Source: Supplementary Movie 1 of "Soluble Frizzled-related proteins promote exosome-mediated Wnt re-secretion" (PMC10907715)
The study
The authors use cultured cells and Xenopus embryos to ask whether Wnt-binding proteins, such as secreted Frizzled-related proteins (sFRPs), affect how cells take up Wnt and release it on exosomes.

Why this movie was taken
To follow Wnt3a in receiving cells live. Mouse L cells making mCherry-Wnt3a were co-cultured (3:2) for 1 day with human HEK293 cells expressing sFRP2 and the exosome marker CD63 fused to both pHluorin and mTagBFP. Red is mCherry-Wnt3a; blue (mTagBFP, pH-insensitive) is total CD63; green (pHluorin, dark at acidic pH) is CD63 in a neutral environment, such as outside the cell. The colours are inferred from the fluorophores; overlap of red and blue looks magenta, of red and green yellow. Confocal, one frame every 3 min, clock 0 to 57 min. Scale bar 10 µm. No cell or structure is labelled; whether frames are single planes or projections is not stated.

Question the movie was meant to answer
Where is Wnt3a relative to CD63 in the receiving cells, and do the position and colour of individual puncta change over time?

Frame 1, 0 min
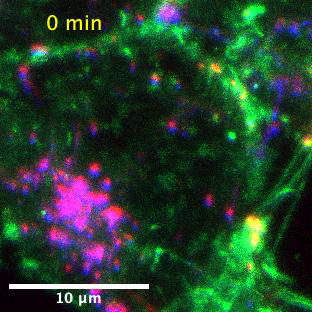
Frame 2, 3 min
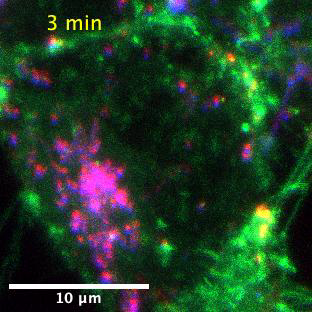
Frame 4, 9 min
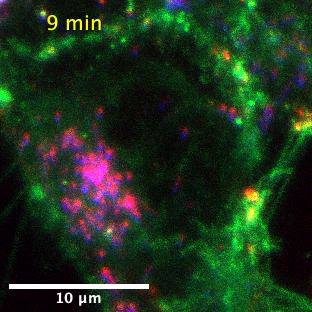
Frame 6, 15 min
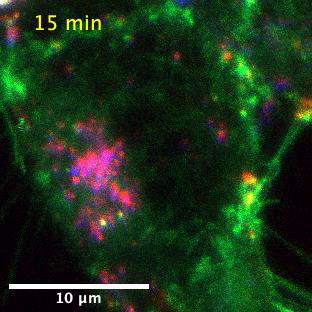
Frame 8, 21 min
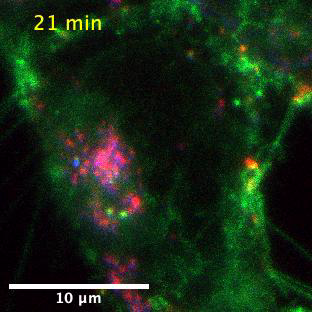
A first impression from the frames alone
One Wnt3a-rich compartment can probably be followed throughout and changes pH state late, after close contact with a neutral endosome. The frames show a large bright Wnt3a spot at the same edge of the cluster in almost every frame. It has no clear pHluorin until about 27 min, when a pHluorin-bearing endosome lies about 0.7 µm away. A trace appears at 30 min, the signal climbs to 45 min, and it persists to 57 min while the two objects separate again. Established: endosomes and lysosomes can exchange content in brief contacts without merging fully. Inference: a brief exchange may have delivered CD63-pHluorin or disturbed acidification. The slow climb fits gradual alkalinisation better than one delivery. A single event could be coincidence.

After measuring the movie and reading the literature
Wnt spot slowly turns green; contact cause unproven
In one filmed cell, one bright Wnt3a spot slowly gains the green signal that marks neutral surroundings, but so do most neighbouring spots, nothing shows that touching a neighbour caused it, and the paper already marks this spot with arrows and calls the change secretion.

The question is whether one Wnt3a-rich compartment changed its pH state after touching a neutral neighbour. Three needed tests cannot be run here: luminal pH was not calibrated, no low-light control exists, and 3-min frames cannot show a brief contact. The evidence is one spot in one cell.

The description holds. A compact red spot at the lower nuclear edge of the cluster was tracked in 20 of 20 frames, securely from about 18 min; earlier it is clipped and blended. It has no green above background in the first 10 frames and green in all of the last 10. Green climbs from 30 to 45 min and persists to 57 min, always within about 0.23 µm of the red peak while the spot travels several micrometres. A ramp from 26 to 41 min fits better than a step. A green-rich punctum does come to 0.66 µm at 27 min, but the two stay resolved.

The proposed cause is not supported. Most other red spots change as well: 1 of 27 carry green at the start and 16 of 21 at 42 min, against chance overlap of 0.01 and 0.06; among the ten brightest the count goes from 0 to 9. Green puncta outside the cluster decline meanwhile. The rise is uneven, the cluster count falls after 48 min, and these other spots were not linked one by one. A first pooled test favoured contact (p=0.001) but was confounded. Within frames, gains were no more frequent near green neighbours: 11 of 102, p=0.44. That test had power of only 0.54 for a fivefold effect, so contact in this single case remains possible.

The source paper already arrows this spot in Fig. 1x, splits its channels in Supplementary Fig. 8 and says green gradually accumulates. Supplementary Fig. 9 counts yellow puncta as exosomes. The authors read the change as secretion. Surface fusion gives a sudden pHluorin rise (PMC5839777), which fits a 15-min climb poorly, but trapped exosomes cannot be excluded without z data.

My preferred reading is slow loss of acidity in many compartments of this cell. Light damage is a candidate because all channels fade, though I found no paper showing it with this reporter. Physiological loss of acidity is also possible (PMC8919340). Endosome kissing is established elsewhere (PMC5026700).

What remains is a caution: in this movie, magenta to yellow may report neutralisation inside the cell rather than release. Low-dose imaging in z with an impermeant quencher of surface pHluorin would decide.

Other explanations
1. Brief contact with exchange (first reader; about 10%). For: the 0.66 µm approach at 27 min just precedes the onset. Against: puncta stay resolved; the ramp continues as they part; gains are not more frequent near green neighbours (11 of 102 gains; 0.11 below 1 µm v 0.10 beyond, p=0.44; p 0.19-0.92 in eight settings). The test is weak: with 11 events power is 0.54 for a fivefold and 0.74 for a tenfold effect. It neither excludes modest effects nor this single event; 3-min frames cannot see a brief contact.
2. Re-secretion (authors; about 15%). For: reporter design. Against: fusion neutralises the lumen suddenly (PMC5839777), whereas this takes about 15 min in a compact spot. However, CD63-pHluorin signals there can persist through trapping of exosomes, and without z data release under the cell cannot be excluded.
3. Arrival of neutral or newly made CD63-pHluorin by many small fusions (about 12%). Fits a ramp; not separable from pH because blue is faded and displaced.
4. Optical causes: dequenching as mCherry bleaches, or focus bringing other objects into view (about 8%). Red clipping prevents the first test; co-movement argues against focus for the tracked spot but not for the cluster counts.

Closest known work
Nearest: PMC10907715 (source, opened): same spot, same change, read as secretion. Left as new: only the measured ramp, the cluster counts and the absence of evidence for contact; no new mechanism.
PMC5839777 (opened): CD63-pHluorin reports MVB fusion as a sudden increase, mean signal 106.55 s; the rise here lasts about 15 min.
PMC7190671 (opened): parent dual-colour reporter; endocytosed exosome deposits go yellow to red on acidifying, the opposite direction.
PMC5026700 (opened): endosome-lysosome kissing and fusion transfer dextran and precede cathepsin activity; not pHluorin gain in a Wnt3a/CD63 compartment.
PMC8919340 (opened): nSMase2 counteracts MVB acidification and favours vesicle secretion; no single-compartment live trace in the passages read.

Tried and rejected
A pooled distance test favoured contact: new green puncta lay closer to older green ones than non-green red ones did (median 0.87 v 1.28 µm, p=0.001). Rejected because it pooled frames with very different numbers of green puncta and counted moving or split green puncta as new; the frame-stratified test that follows non-green red peaks showed no effect. Its time-reversed control leaned the other way (p up to 0.996, losses farther from green), which shows that the matching itself may be biased. An injected fivefold effect was recovered with 30 events, more than observed, so power was redone at 11 (false-positive rate there 0.075). Isolated puncta outside the cluster had too few members after 27 min (0-3 per frame). Red area shrinkage not read as size because of clipping and bleaching.

